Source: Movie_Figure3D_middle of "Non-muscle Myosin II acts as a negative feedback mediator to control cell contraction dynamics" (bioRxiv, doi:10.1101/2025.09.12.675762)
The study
Adherent mammalian cells can generate pulses of Rho activity that drive local cell contraction. The authors use simulations, long-term expression of active ROCK1 and light-controlled ROCK1 recruitment to study how these pulses are regulated. ROCK1 is a kinase that activates non-muscle Myosin II.

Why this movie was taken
It is one of a set comparing living U2OS cells with and without constitutively active ROCK1 (CA-ROCK1, a truncated form that works independently of Rho). One region is shown in two greyscale panels. Left: mCherry-CA-ROCK1. Right: mCitrine-GEF-H1 C53R, a Rho activator that does not bind microtubules; it stimulates the contraction network, and its recruitment to the plasma membrane is used as a readout of local Rho activity. Imaging is by TIRF microscopy, which shows signal at and close to the membrane attached to the glass. Cells were on collagen-coated glass, 42 h after plating at the start. One frame every 8 s; the printed clock runs from 00:00 to 23:04 min:sec. Scale bar 10 µm.

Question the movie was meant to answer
In a cell expressing CA-ROCK1, does the GEF-H1 C53R signal at the attached membrane change over time, and if so where and how?

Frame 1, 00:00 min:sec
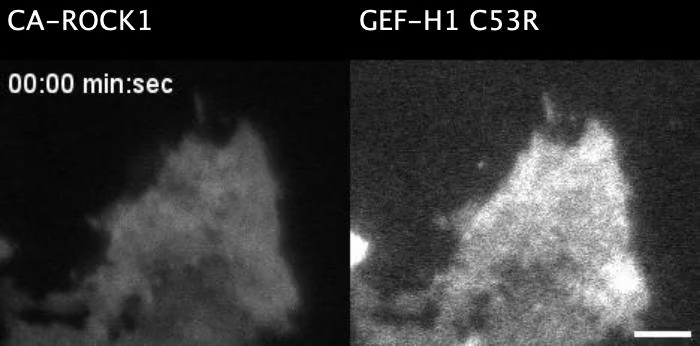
The attached cortex of this U2OS cell houses an excitable contraction network. In earlier work, active Rho was found to bind GEF-H1 and draw it to the plasma membrane, where GEF-H1 activates more Rho. Rho also switches on ROCK, which activates Myosin II, and slower inhibition linked to myosin then helps end each pulse. GEF-H1 C53R is not held on microtubules, so it is free to join this loop, and its membrane enrichment reports local Rho activity. CA-ROCK1 drives myosin without needing Rho, so the experiment asks how Rho behaves when the kinase arm is always on.

At the start, the cell has a broad, tapered lobe spread on collagen, with a notched tip and a thin process, possibly a retraction fibre, beyond it. GEF-H1 C53R is already unevenly distributed: it is strongly concentrated in a patch a few micrometres wide near one basal flank, and more modestly at a corner of the tip and along the margins. CA-ROCK1 is fairly even and shows no comparable peak at the flank, so closer membrane contact or thicker cytoplasm alone probably does not explain that patch. It is probably a site of high Rho activity, but one frame cannot tell a passing pulse from a stable domain.

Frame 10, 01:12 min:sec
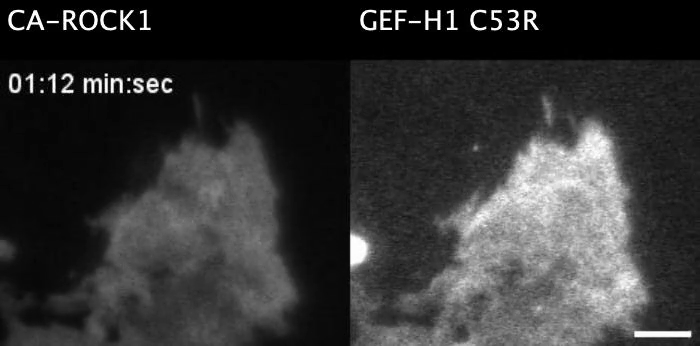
GEF-H1 C53R is leaving the flank patch, so the strong recruitment there was transient, not a fixed domain. The loss is not smooth: the patch weakens by about 00:32, brightens again at 00:48, shrinks to a compact spot by 01:04, and is only slightly above its surroundings at 01:12. The last drop takes about 8 s, fast enough for GEF-H1 to unbind as local active Rho falls. One weakening and recovery hints at repeated firing at the same site, so the low signal now may be a trough, not the end.

CA-ROCK1 stays even and the cell's outline barely moves, which argues against membrane lift-off or retraction as the cause. Rho signalling here probably still fluctuates even though the kinase arm is always on.

The tip corner keeps its enrichment, so regulation differs between sites. A thin GEF-H1 arc also crosses the lobe, clearest from 01:04, perhaps along a contractile actin bundle, though actin is not labelled.

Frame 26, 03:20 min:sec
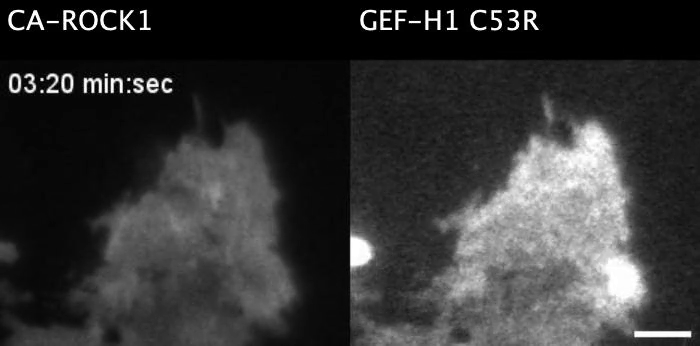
The cortex at the basal flank is firing repeatedly: GEF-H1 C53R returns to the same patch, leaves and returns again. The site is still quiet at 01:36, strongly enriched by 01:52 and peaks at about 02:00. It then shrinks to a small core by 02:40 without emptying, and is back at full strength at 03:20. This confirms that the low signal at 01:12 was a trough.

Recruitment within about 16 s fits Rho–GEF-H1 positive feedback, and the fading fits slower inhibition followed by recovery. At its 02:00 peak the zone spans roughly 9 µm and reaches inward from the edge, but it does not spread across the lobe. CA-ROCK1 shows no matching rise, so the pulses probably reflect changes in Rho activity rather than membrane contact or local kinase build-up. Constant kinase activity therefore has not abolished the cycling here.

The tip corner is not merely a steady domain. Its GEF-H1 builds into a broader patch by about 03:12, together with the flank pulse but with a smaller rise, and again without a CA-ROCK1 rise. Two cortical sites can therefore be active at once, perhaps by coincidence. The flank edge barely moves. The GEF-H1 arc persists through 02:56 but is less distinct at 03:20, when the tip patch fills the cortex beside it.

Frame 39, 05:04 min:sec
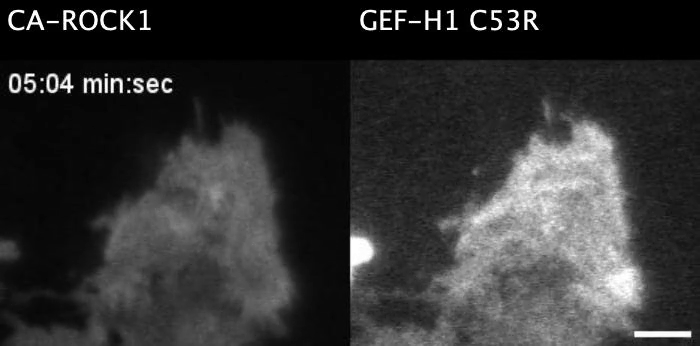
The flank cortex completes another full cycle and starts to come down from the next pulse, so Rho activity here repeats locally with a fairly regular rhythm for now. GEF-H1 C53R shrinks to a smaller core by 03:36 and is near the level of its surroundings from 03:52 to 04:16. It then refills the same patch by 04:32, peaks at about 04:44 and is already contracting at 05:04. The last three peaks, at about 02:00, 03:24 and 04:44, are each about 80 s apart.

The quiet phase of at least 24 s is probably a refractory period in which inhibition decays before positive feedback can reignite. In earlier work, Rho rose within seconds of GEF-H1 reaching the membrane whereas myosin followed over minutes, so slow myosin could set such a pause (PMC7710677). CA-ROCK1 does not cycle with the patch, so the timing must come from something else that still varies, perhaps endogenous Rho-dependent ROCK, actomyosin assembly or a RhoGAP.

The tip patch fades back by about 03:52, so the enrichment there was a pulse too, though a weaker one. The GEF-H1 arc is distinct again from 03:36 and stays in place while the flank cycles, which suggests a more stable structure.

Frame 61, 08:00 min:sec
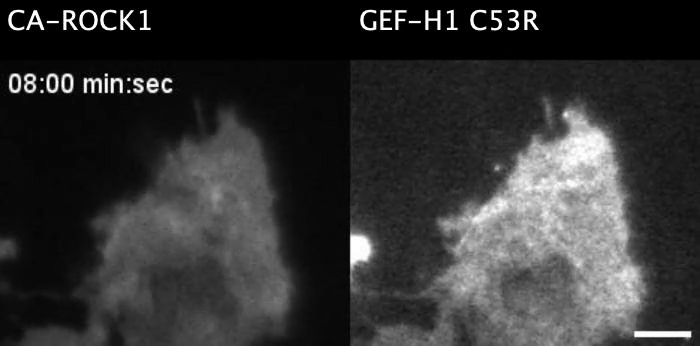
The flank cortex stays excitable, but its rhythm loosens. GEF-H1 C53R has left the patch by 05:20 and stays near the level of its surroundings until 06:32, apart from a faint rise around 06:08. It then returns in a strong pulse that peaks at about 07:04 and is mostly gone by 07:28. This peak comes about 140 s after the last, against about 80 s before. The faint rise may be a subthreshold event, so the site probably recovers and then waits for a fluctuation large enough to trigger positive feedback.

The tip corner fires again: GEF-H1 builds gradually after 05:30 and forms a broad patch by 08:00, without a matching CA-ROCK1 rise. This time the tip peaks about 1 min after the flank, so the two sites are not locked together. The tip's slower, weaker rise suggests less effective feedback there.

Beside the notch, the edge has extended into a small point by 05:36, visible with both markers, and keeps it. The central dark region sharpens in both channels, more likely from changed membrane–glass distance than from local Rho loss.

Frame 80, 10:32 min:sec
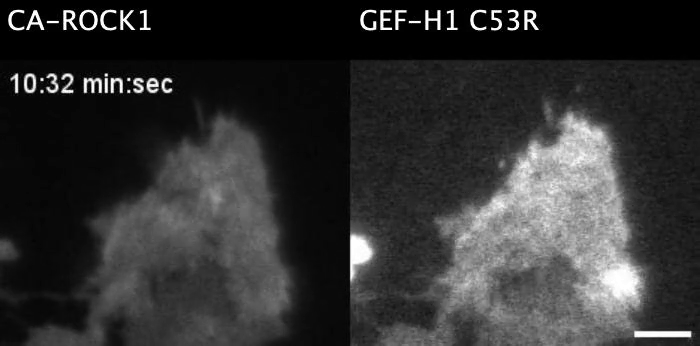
The flank cortex fires again after a much longer quiet spell, so it remained excitable while apparently silent. GEF-H1 C53R stays near the level of its surroundings there from 08:24 through 10:16, then begins to gather just inside the edge at 10:24 and fills a patch several micrometres wide by 10:32. That is about 3.5 min after the strong state at 07:04, with no full pulse between, against about 80 s for the early pulses and 140 s for the last interval. The long wait followed by a full-strength response fits an excitable site, where a fluctuation must cross a threshold before Rho–GEF-H1 feedback takes over. The earlier regular rhythm would then be the same circuit when it is triggered as soon as it recovers.

CA-ROCK1 again shows no matching peak, so constant kinase activity has probably spared the triggering step.

The tip corner's patch peaks just after 08:00 and loses its broad form by 08:48, then varies only weakly, so the tip behaves as a slower, lower-amplitude pulse site. By 10:32 the point beside the notch has shortened slightly in both channels.

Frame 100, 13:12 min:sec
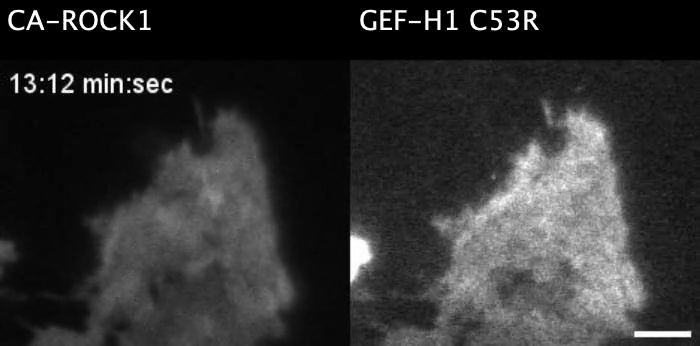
The flank cortex completes its full-strength pulse and then fires a second one of equal strength, so the long silence before 10:32 has given way to renewed cycling. GEF-H1 C53R is highest at about 10:40–10:56, is near the level of its surroundings from 11:28 to 12:08, peaks again at about 12:32 and is gone by 13:12. The peaks are about 105 s apart and each pulse lasts about 50–60 s. A full response after so short a pause means that inhibition had largely decayed within about a minute, so the earlier long silence more likely reflected waiting for a trigger than slow recovery.

In both pulses the enriched zone starts near the edge and broadens inward by about 4 µm over 16 s, reaching about 10 µm across. Active Rho probably recruits GEF-H1 into neighbouring cortex for a short distance before inhibition stops it. CA-ROCK1 shows neither the rise nor the broadening.

The notch beside the tip deepens gradually in both channels after about 11:30, indicating slow local edge retraction. No strong GEF-H1 pulse accompanies it, and the last tip pulse ended well before, so this movie does not link it to pulsed Rho activity.

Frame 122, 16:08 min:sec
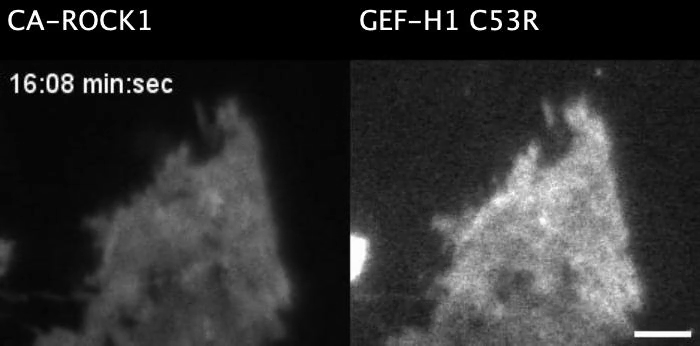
The flank cortex fires another clear pulse after a long quiet phase, so its excitability persists late into the movie. GEF-H1 C53R stays near the level of its surroundings there from 13:12 through 15:12, appears at 15:20, fills a patch several micrometres wide by 15:28–15:36 and is gone by 16:08. This peak comes about 3 min after the one at 12:32 yet is somewhat less intense, so a longer rest did not bring a stronger response; chance triggering fits better than recovery time alone. During the pulse the enriched core moves about 2 µm along the flank toward the lobe's base. Moving spots of Rho activity have been seen in this network before (PMC7710677). CA-ROCK1 again shows no matching rise.

A compact GEF-H1 spot in the lobe's interior has become distinct during this interval and is sharp at 16:08. It holds its place without spreading or cycling and has no CA-ROCK1 counterpart, so it is more likely a small structure near the membrane than a Rho pulse or closer contact.

The notch keeps widening and deepening in both channels while the tip beyond it extends by about 2 µm, leaving a thinner neck. Retraction and protrusion side by side could reflect CA-ROCK1-driven tension or adhesion turnover, though neither is measured here.

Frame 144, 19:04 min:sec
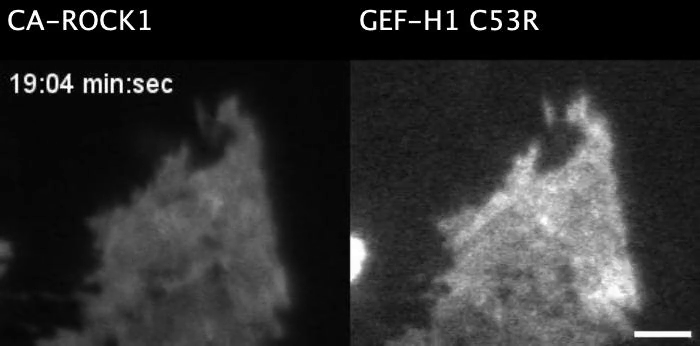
The flank cortex fires again about 3 min after the 15:36 pulse, in the weakest full pulse so far. GEF-H1 C53R stays near the level of its surroundings there from 16:08 through 18:16, apart from a small spot at 18:08 that is gone 8 s later. A loose patch several micrometres wide appears at 18:24, strengthens by 18:32 and broadens inward by 18:48. The spot may be a fluctuation that failed to ignite, so it cannot be taken as the pulse's origin. The later spread again fits Rho–GEF-H1 feedback recruiting neighbouring cortex. By 19:04 the patch is weaker and patchier, but its core remains enriched, so inhibition is probably gaining in this single pulse without having ended it. Lower intensity at each of the last two pulses suggests that the site's feedback is becoming less effective.

CA-ROCK1 shows neither the rise nor the spread, again arguing against local kinase build-up or closer membrane contact as the cause.

The notch becomes slightly deeper and rounder in both channels, thinning the neck of the tip, still without a strong GEF-H1 pulse beside it. The interior GEF-H1 spot stays in place at nearly constant contrast through the flank pulse, which supports a stable structure.

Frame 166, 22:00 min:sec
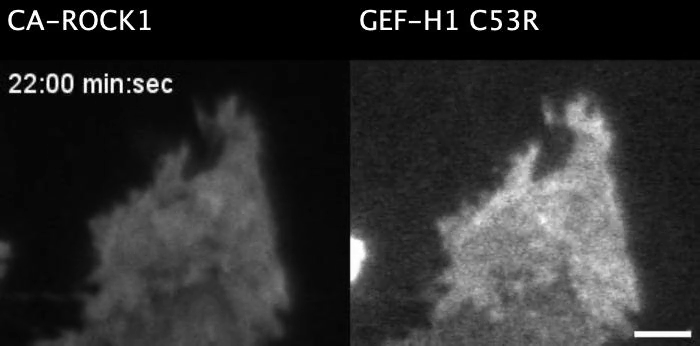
The flank cortex ends its pulse and stays quiet, as expected when inhibition outlasts Rho activity. The remaining GEF-H1 C53R enrichment is gone by about 19:28, and the site stays near the level of its surroundings through 22:00 without even a weak pulse. This silence of about 2.5 min resembles earlier gaps that ended in renewed pulses, so it probably reflects recovery plus waiting for a trigger, not lost excitability, though the last pulse was weak. CA-ROCK1 shows no matching drop.

No other region takes over with a strong pulse. GEF-H1 remains modestly enriched at the tip and in a band along the opposite margin, probably a more stable structure. The interior spot persists but looks elongated at 21:28, so it may be part of a short linear structure.

The notch is being remodelled in two directions in both channels. Its base recedes by another 1.5 µm or so, while the edge on the tip's side advances and slightly widens the neck, and by 22:00 the tip has sent a short bridge to the thin process. Retraction and protrusion occur within a few micrometres of each other, which weakens uniform sustained tension as the sole explanation.

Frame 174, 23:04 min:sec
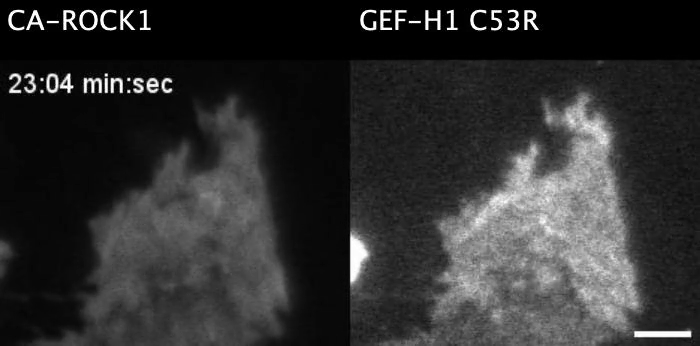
The flank cortex stays quiet to the end of the movie: GEF-H1 C53R remains near or slightly below the level of its surroundings, and no strong pulse starts elsewhere. About 3.5 min have passed since the last pulse cleared, longer than earlier quiet spells, so my comparison with gaps that ended in firing no longer settles the matter. The site may still be waiting for a trigger, or its excitability may have fallen, as the weakening of the last two pulses would suggest.

The band along the opposite margin persists without spreading, and the interior spot repeatedly appears as a short line. Both fit stable structures, perhaps actomyosin bundles, better than pulses, although neither is identified here. The edge now begins to refill the notch: its base advances by about 1 µm, the neck widens, and the tip stays joined to the thin process. The CA-ROCK1 distribution barely changes.

Over the whole movie, GEF-H1 recruitment was therefore dynamic but mainly confined to one flank, with irregular intervals and two weaker pulses at the tip early on. The flank edge crept inward by about 1.5 µm in all, without clear steps at the pulses. Active kinase did not abolish local Rho pulses; whether it restricts or slows them needs comparison with cells lacking CA-ROCK1.

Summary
In earlier work, active Rho was found to recruit GEF-H1, which activates more Rho, while slower myosin-linked inhibition helps end each pulse (PMC7710677). CA-ROCK1 keeps the kinase arm active without needing Rho. In this U2OS lobe, the cortex at one basal flank still fires repeatedly. GEF-H1 C53R is strongly enriched there at 00:00, fades and briefly recovers by 01:12, and peaks again near 02:00, 03:24, 04:44, 07:04, 10:48, 12:32, 15:32 and 18:44. The early peaks are regular, about 80 s apart; later gaps vary from about 1.7 to 3.7 min, as expected of an excitable site rather than a precise clock. The last two pulses are weaker. The enriched zone starts near the edge and broadens inward to about 10 µm, but none crosses the lobe. The tip corner has two weaker pulses, near 03:16 and 08:08. The flank is quiet from about 19:28 to the end. Meanwhile the notch beside the tip deepens from about 11:30 and begins to refill after 22:00, and CA-ROCK1 never cycles with the flank.

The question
Yes. In this cell, GEF-H1 C53R at the attached membrane changes over time, mainly as pulses lasting about a minute or less in one flank patch that grows to about 10 µm. The patch is strong at 00:00, 03:20 and 10:32, weaker and patchier at 19:04, and absent at 23:04. CA-ROCK1 shows no matching change, which argues against membrane contact or local kinase build-up as the cause. The tip pulses twice at lower amplitude, and most of the lobe does not pulse. The companion movies put this in context: a control cell pulses strongly across much of its attached surface, at several sites, to the end, whereas another CA-ROCK1 cell shows no comparable pulses. This cell lies between them. That fits restriction of pulses by CA-ROCK1, but with one cell each, different display scaling and unmatched expression it does not prove it. Rho activity is inferred from GEF-H1 recruitment.

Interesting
1. The flank fires less often with time, its last two pulses weaken, and it finally falls silent. Inhibition may be building up, or excitability falling; chance is an alternative, while bleaching is unlikely to be enough because the lobe's interior dims by less than a tenth. Confidence is moderate for the trend and low for the cause. Longer recordings of many cells with an independent Rho sensor, followed by acute ROCK or myosin inhibition, would test this.

2. The notch retracts while the tip beyond it extends by about 3 µm and by 22:00 bridges to the thin process, all without a strong GEF-H1 pulse beside it at the time. Adhesion turnover and steady tension may control this edge more than pulsed Rho does. Confidence is high for the shape change and low for the mechanism. Paxillin and actin imaging with traction measurements would test it.

3. CA-ROCK1 gathers into a modest focus inside the lobe over the first 5 min and keeps it, fading slightly late, without an equal GEF-H1 focus. Full-length ROCK1 is recruited to Rho pulses in these cells, partly through a C-terminal domain that CA-ROCK1 lacks (PMC13646499), so this focus is unlikely to mark a Rho pulse. The kinase may associate with an actomyosin structure, or the membrane there may differ locally. Confidence is low. Co-imaging myosin II, a membrane marker and kinase-dead ROCK1 would distinguish these.

